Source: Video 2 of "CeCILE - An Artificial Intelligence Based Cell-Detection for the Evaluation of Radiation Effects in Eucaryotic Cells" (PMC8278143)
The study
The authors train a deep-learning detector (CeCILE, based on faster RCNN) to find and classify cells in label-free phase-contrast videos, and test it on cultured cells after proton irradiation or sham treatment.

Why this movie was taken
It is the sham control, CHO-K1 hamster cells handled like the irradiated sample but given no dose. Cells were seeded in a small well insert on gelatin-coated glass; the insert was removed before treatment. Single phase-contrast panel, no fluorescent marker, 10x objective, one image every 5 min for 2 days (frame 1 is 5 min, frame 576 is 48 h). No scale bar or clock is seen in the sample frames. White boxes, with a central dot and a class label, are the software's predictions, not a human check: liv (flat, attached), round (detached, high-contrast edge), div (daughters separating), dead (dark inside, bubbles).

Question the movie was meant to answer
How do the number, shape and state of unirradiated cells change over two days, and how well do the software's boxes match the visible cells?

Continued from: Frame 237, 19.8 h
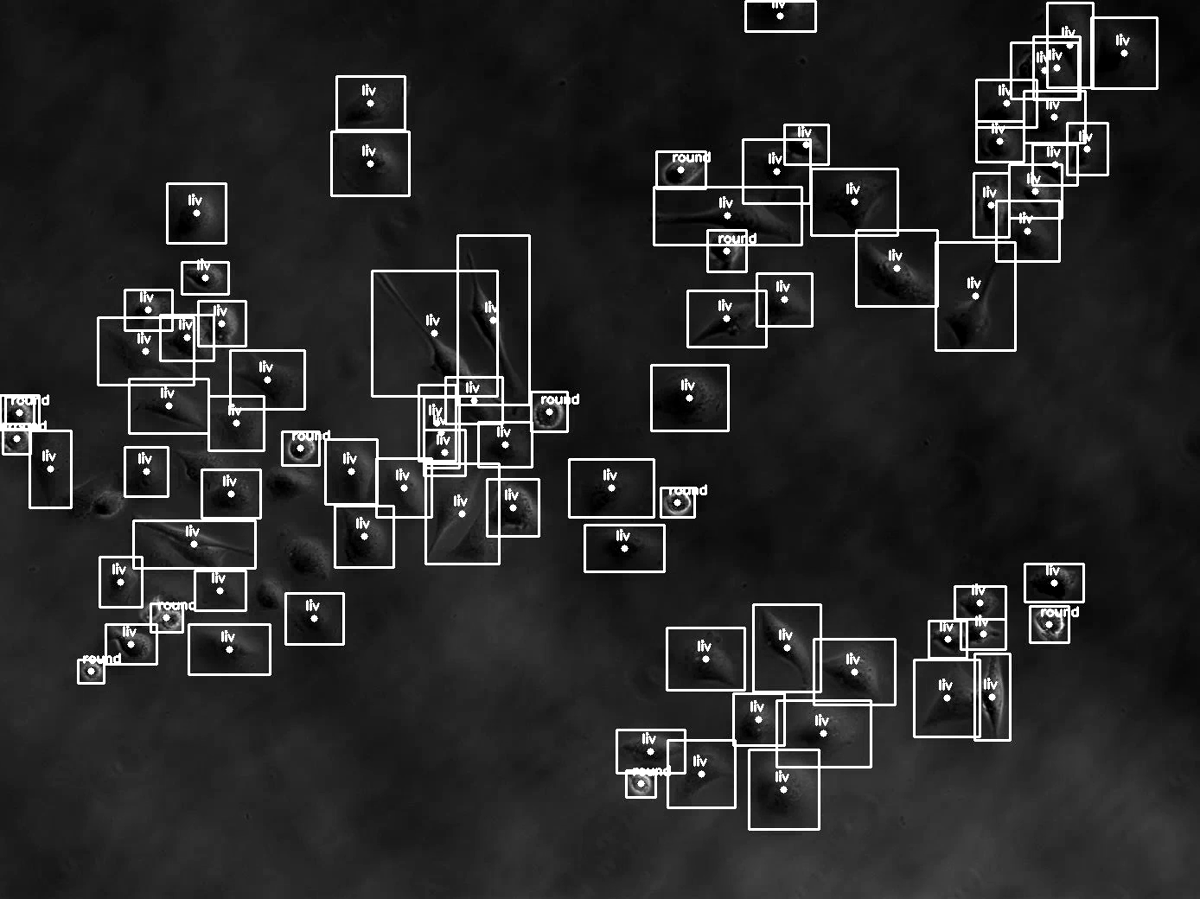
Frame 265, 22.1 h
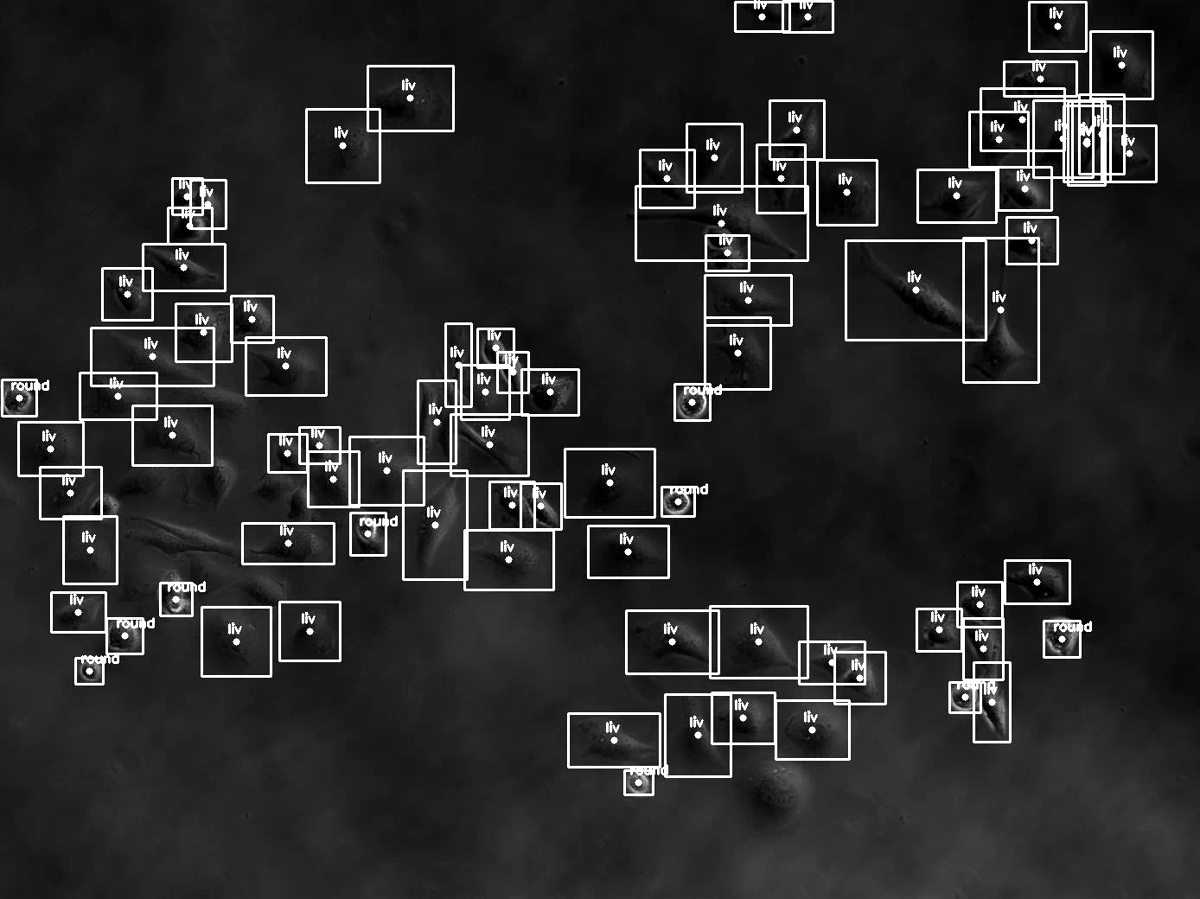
Mitosis now reaches both central spindle cells, showing that even very elongated cells can round up to divide. The left one stays stretched until about 20.6 h, is a ball by 20.7 h and gives way to two bodies by about 21.4 h; the right is still long at 21.4 h, a bright ball at 21.7 h and two cells by 22.0 h. Cortical actomyosin probably drives the rounding as adhesions loosen, so the left cell's earlier body shift may have been partly pre-mitotic retraction rather than migration alone.

The topmost left-hand cell rounds cleanly, flat at 20.2 h and a smooth ball from 20.4 to 21.0 h, but its division looks abnormal. It is two bodies at 21.1 h, and a third appears below them by about 21.4 h; all three remain now, while the spindle cell beneath stays separate. A tripolar spindle is likely, or one daughter has furrowed again.

Pairs also form from the uppermost cell, one in the central group and one in the lower group, while the cell right of centre has just rounded. The isolated upper daughters move apart, consistent with renewed adhesion and crawling.

A few small bodies stay round. Box gaps persist: a flat lower cell and the lower-left spindle cell are visible but unboxed.

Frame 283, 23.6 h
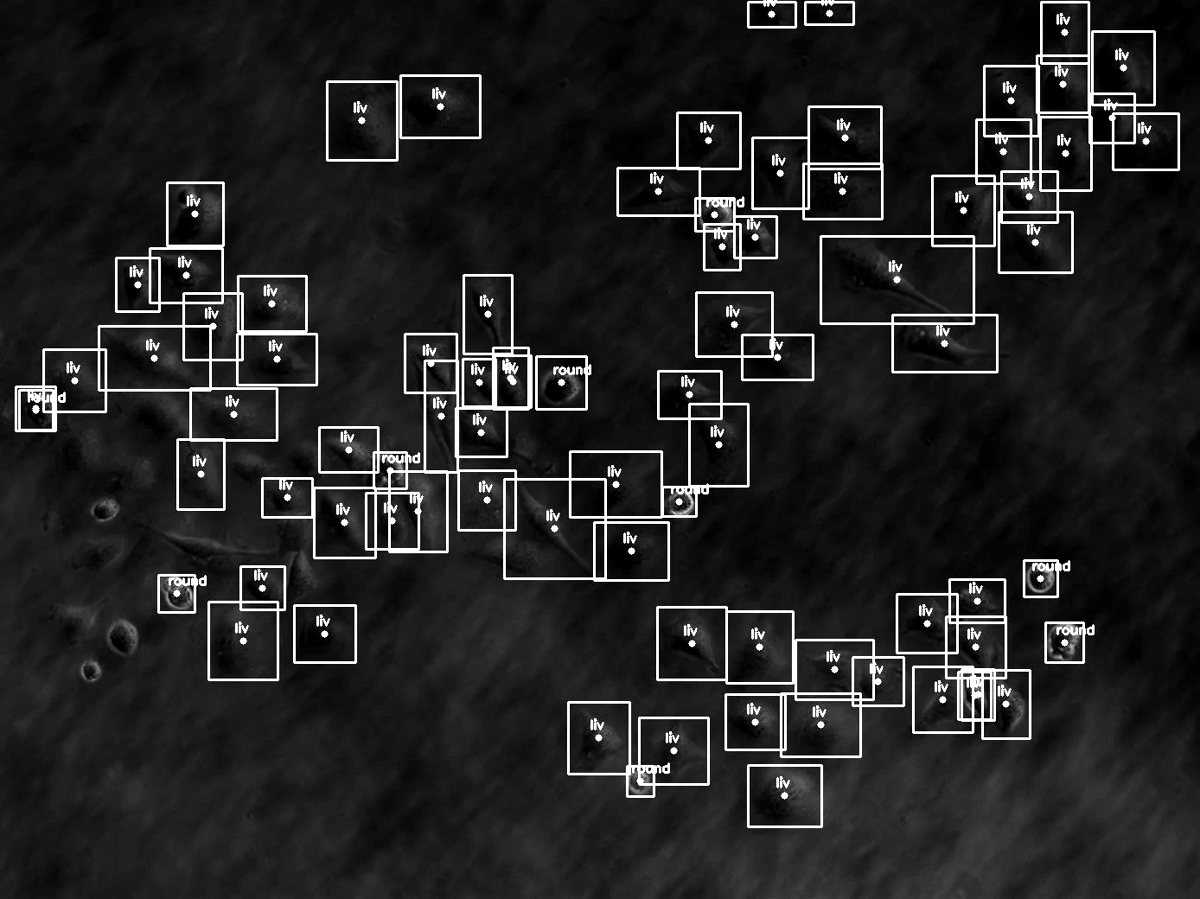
Sham cells keep finishing mitoses and starting new ones, consistent with an unblocked cell cycle. The cell right of centre that had just rounded is a touching pair by 22.3 h, flattening by 22.6 h and two spreading daughters now. The right central spindle's daughters flatten and part, and one lengthens again, so the mother's long shape can be rebuilt soon after division, probably through renewed adhesion and actin protrusion. In the lower-right group, a cell still flat at 23.4 h is a ball at 23.5 h, with cleavage still to come.

The three-way division of the topmost left-hand cell does not hold. By about 23.3 h its three bodies have become one broad flat cell with a small round body on its margin. Two products have probably merged again through furrow regression, which would leave a cell with more than one nucleus; nuclei are not visible here.

A cell at the edge of the central group contracts at 22.6 h, spreads with ruffled edges at 22.9-23.4 h and contracts again. This repeated cycle suggests unstable adhesion, not mitosis.

The large triangular cell on the right pulls in its long upper process by 23.1 h and then stretches sideways. This suggests rear release and repolarization during crawling, since it never balls up.

Three round bodies beside the lower-left spindle lack boxes, so the eight or so round calls understate rounded cells.

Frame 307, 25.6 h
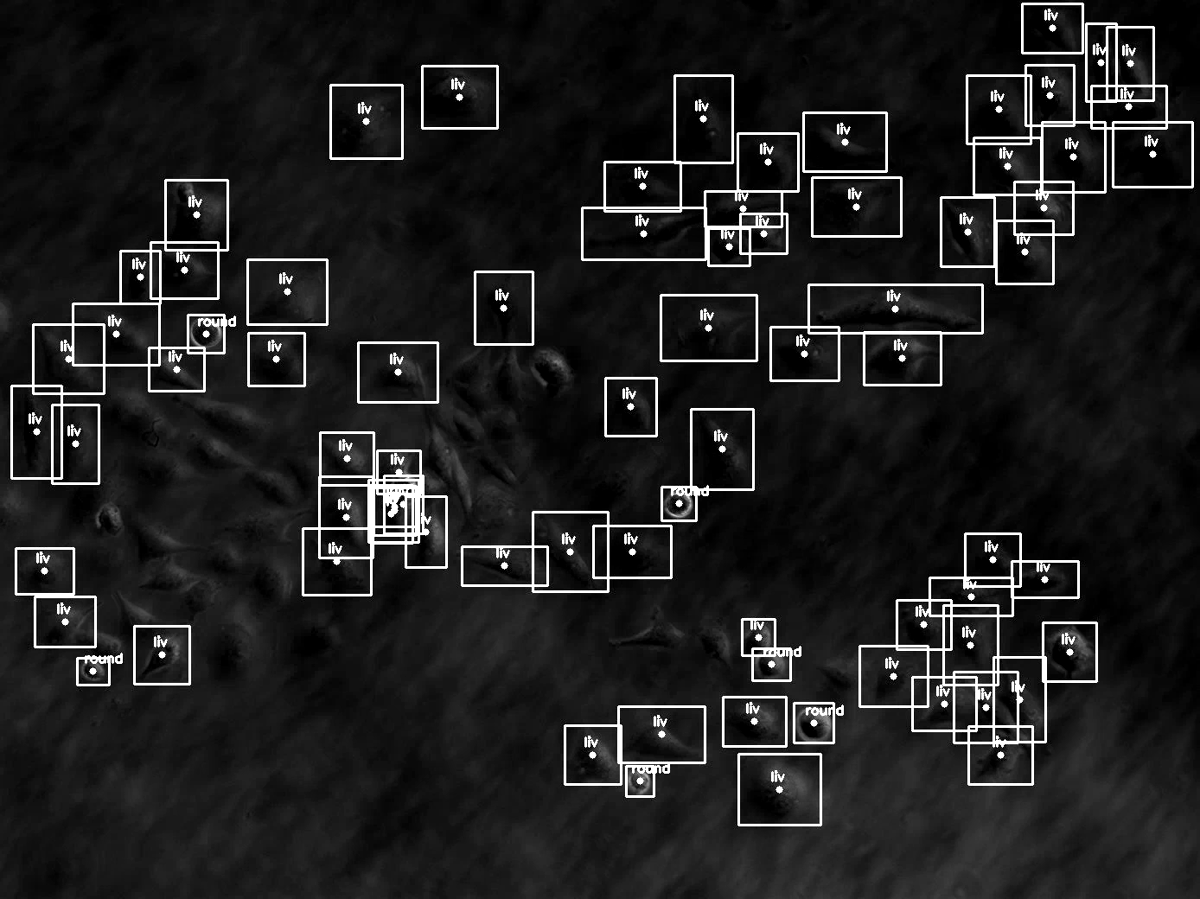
The sham culture goes through a burst of short mitoses, with rounding and cleavage often within about 40 min, consistent with an unblocked spindle checkpoint. In the lower group, one cell is flat at 23.6 h, round by 23.8 h and paired by 24.1 h, then an elongated cell reappears in its place. Its neighbour rounds by 25.2 h and is paired at 25.5 h, while another cell below has balled up since 25.4 h. A broad cell in the left cluster becomes two round bodies by 24.3 h, then flattens as two cells. The cell that had rounded in the lower-right group cleaves at about 24.0 h and is two spread daughters, so that rounding was mitotic. The one at the central group's edge instead respreads with ruffled edges by 23.9 h without cleaving and contracts again by 25.6 h, so it is cycling between retraction and spreading.

The broad, tailed cell just above the triangular one narrows into a long spindle by 25.3 h without rounding, probably through rear retraction and tension between end adhesions.

One lower-left body stays round through a single "dead" call, so death is possible but unproven. Many visible central and lower-left cells are now unboxed, so fewer boxes do not mean cell loss.

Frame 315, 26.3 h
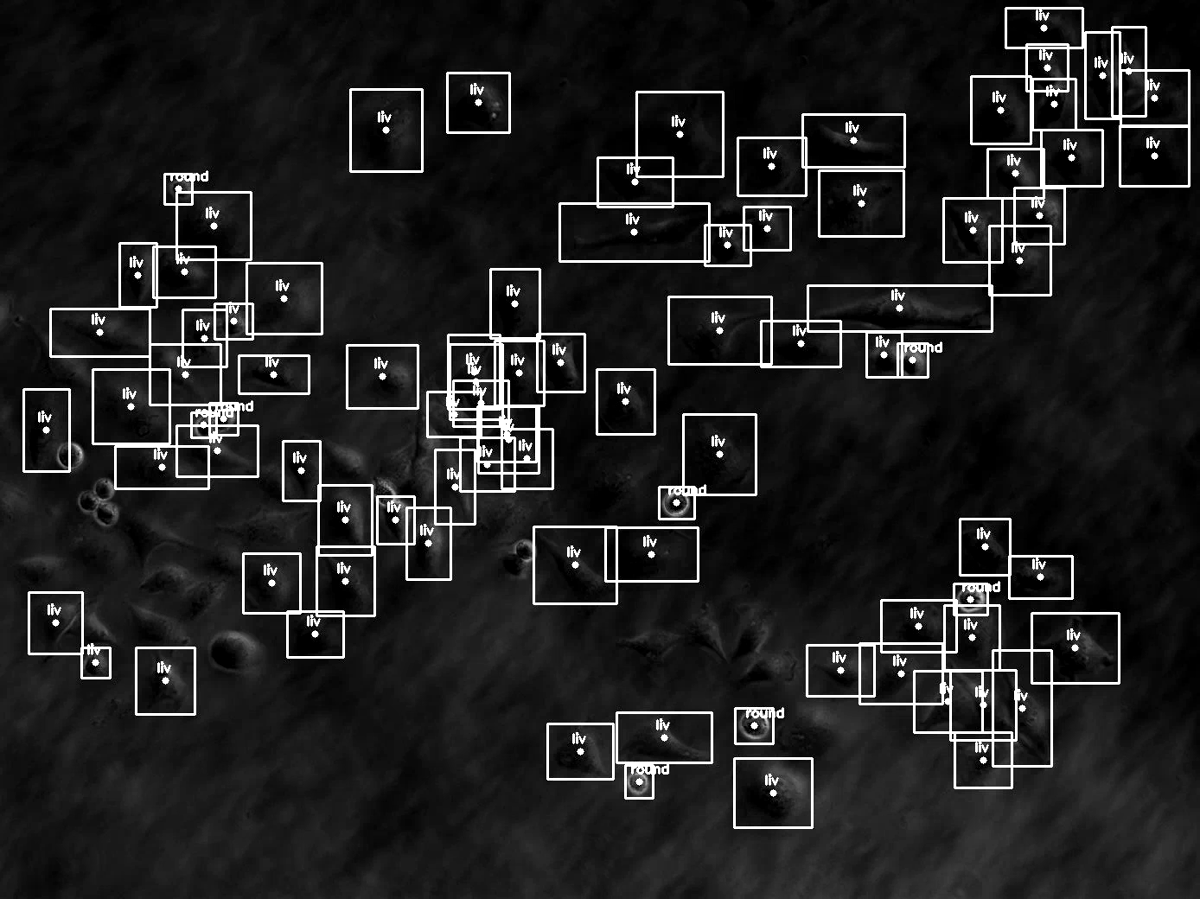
The sham culture produces a dense run of mitoses within about 40 minutes. Upper-right and right-of-centre cells are flat at 25.6 h, round by about 25.7-25.8 h and paired by about 26.1 h; an elongated cell below centre follows, pairing by 26.3 h. Cortical contraction probably drives the rounding, and the prompt pairing argues against a prolonged spindle-checkpoint arrest.

In the left cluster, a round cell is called div at 26.0 h and is two flattening cells by 26.2 h, so here the label catches a real division. A flat neighbour rounds and pairs within roughly 20 minutes. Beside the long-round lower-left body, a flat cell balls up at 25.9 h and cleaves at 26.2 h, so the three-lobed cluster is a pair touching a neighbour.

One rounding fails to divide visibly. The lower-group cell that had balled up flattens again by 25.8 h as one broad cell, so it may have rounded only partly, or left mitosis without cleaving.

The small upper-left body left by the three-way division moves off the broad cell's margin, and its label reverts from dead to round, leaving death unproven. Boxes rise from about 68 to 80, partly because central cells are boxed again, so growth cannot be read from that jump.

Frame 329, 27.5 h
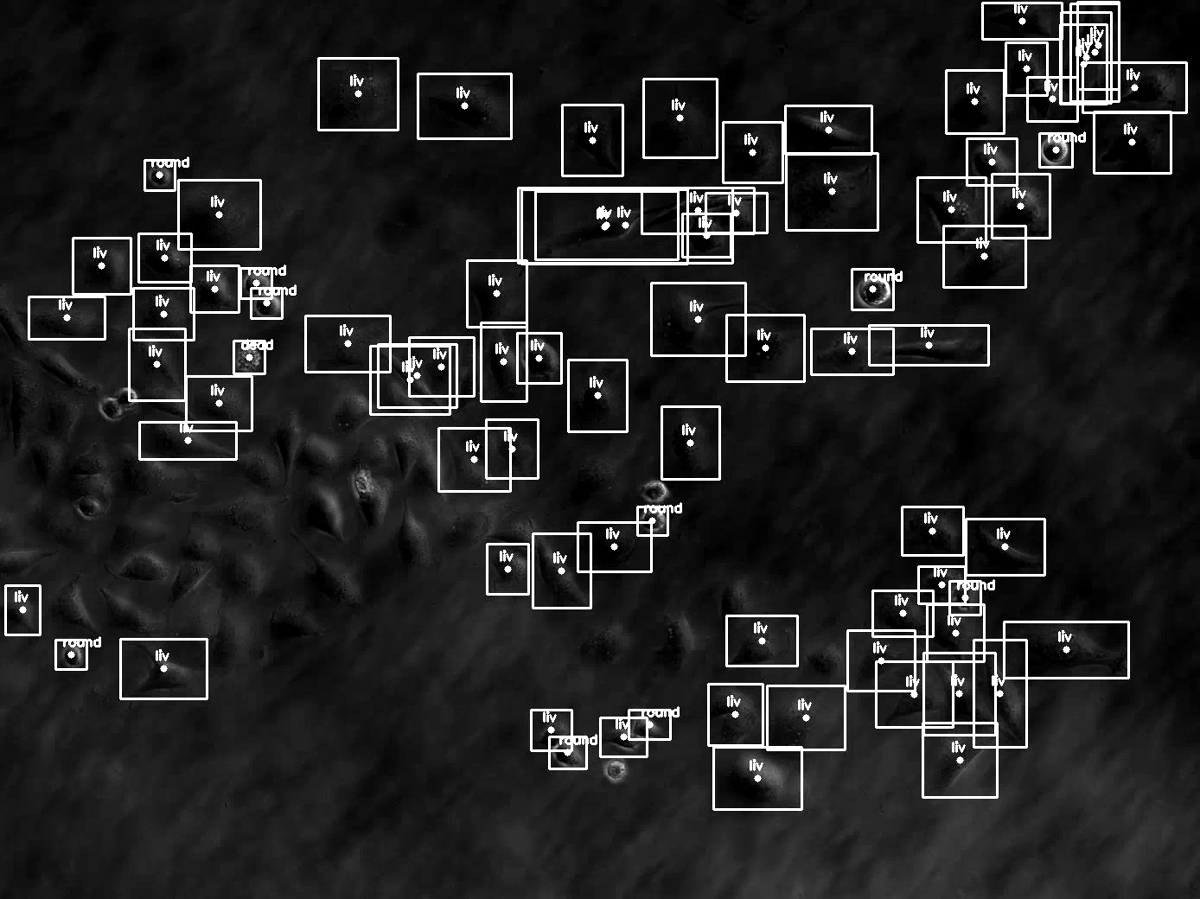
The sham culture keeps dividing, and most mitoses still finish quickly. In the left cluster, one cell is flat at 26.9 h, a bright-rimmed ball by 27.3 h and a pair now. The large lower-left ball blebs strongly at 26.9 h, as cortical tension peaks around cleavage, is paired by 27.0 h and then flattens. Two cells in the lower group also become compact and pair. The long right-central spindle is stretched at 27.2 h and a ball from 27.3 h, probably as cortical actomyosin tension rises and adhesions loosen; cleavage is still to come. The pair below it has respread, one daughter already elongated.

The body right of centre that had stayed mostly round since the start splits into two at about 26.7 h, and both halves are still round. It was therefore probably alive and cycling, and prolonged rounding alone does not mean death.

A few cells depart from the usual pace. Another left-cluster cell rounds by 26.4 h and stays compact for an hour, then turns speckled and is called dead: slow mitosis with blebbing, or early death. A rough, bright body in the central group, now unboxed, is likewise ambiguous. An upper-right cell has stayed round since 26.7 h.

The lower-left pair has flattened away from its long-round neighbour, which persists alone. Numerous flat lower-left cells are unboxed again.

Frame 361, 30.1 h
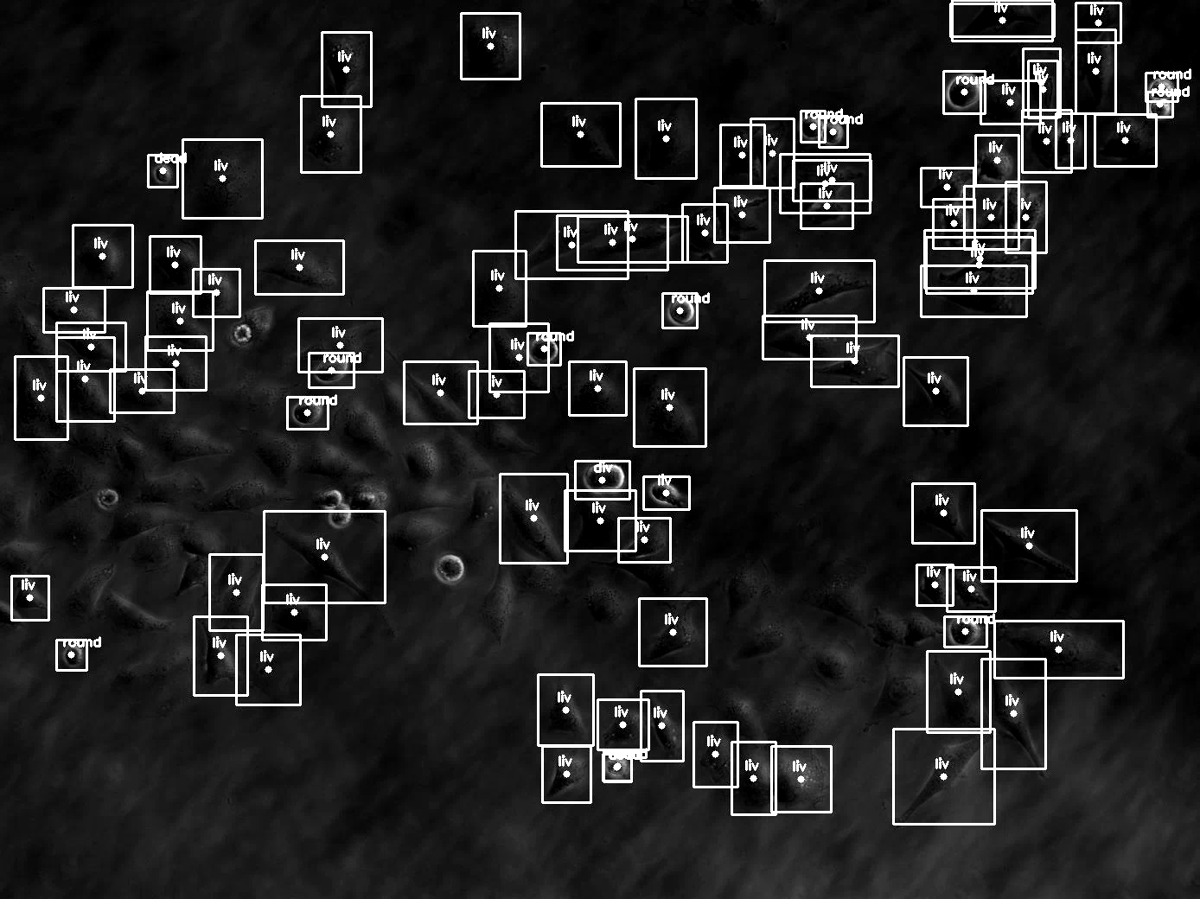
The sham culture keeps dividing without pause, and most mitoses still finish within about an hour. The right-central spindle that had just rounded is two cells by 27.8 h and two flat daughters by 28.4 h, so that rounding was mitotic. An upper-left cell is flat at 28.4 h, round from 28.6 h, paired by 29.2 h and respread soon after. It descends from the isolated upper cell that split near 17.5 h, so this lineage takes about 11.7 h per cycle, close to two divisions a day. A large lower-group cell rounds and divides from 28.4 h. Just below centre, a big unboxed ball at 29.7 h is now two touching lobes called div, a label matching real cytokinesis. Another large ball nearby has just rounded but is unboxed.

Two cells clearly fall outside this rhythm. The speckled left-cluster cell has stayed compact since about 26.4 h while its label flips between dead and round, and the rough central body persists beside a neighbour that rounds and pairs. Both are now more likely dying, or arrested with blebbing, than in slow normal mitosis, so even undosed cells show some background failure. Of the two halves right of centre, one flattens by about 28.3 h and the other stays compact.

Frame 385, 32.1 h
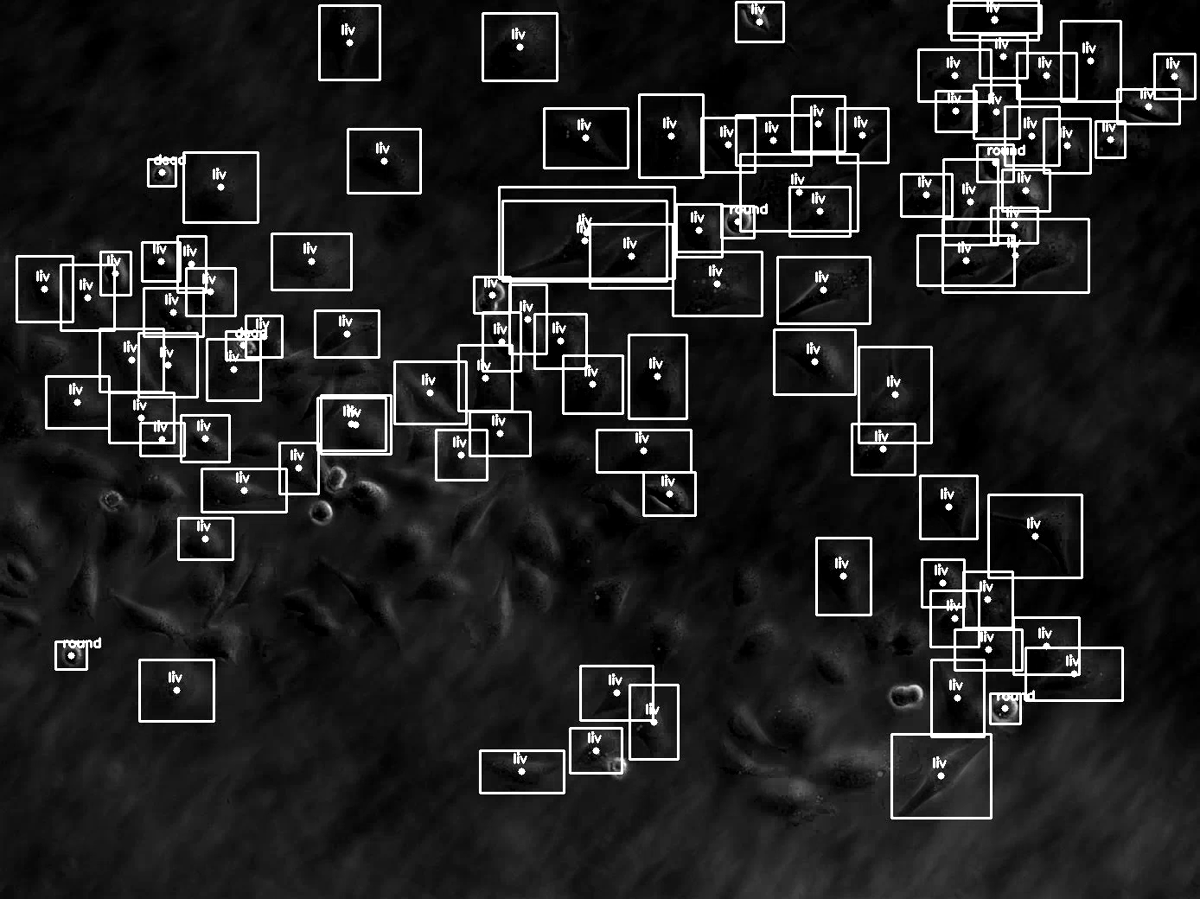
The sham culture keeps cycling at its usual pace, with mitosis beginning while other daughters are still respreading. A stretched cell in the lower-right group is long at 30.5 h, a ball from 30.7 h, cleaving at about 31.3 h and two flattening cells by 31.6 h. Its neighbour is two-lobed by 30.5 h and flattens soon after. Below centre, the div pair has respread by 30.5 h, and the big ball becomes two flattening cells by 30.8 h, so that rounding was mitotic. Left of the lower-right group, a cell still flat at 31.8 h is a ball at 32.0 h and now a bright two-lobed pair, unboxed, about twenty minutes from flat to cleaved; a nearby spindle has just balled up, probably through cortical contraction.

Some cells fail to keep pace. The speckled left-cluster cell remains compact after more than five hours, strengthening the case for arrest or death. Several small bodies in the unboxed central-left band also stay compact. The bright oval just below centre, the compact half of the earlier right-of-centre split, has still not spread more than five hours after that division.

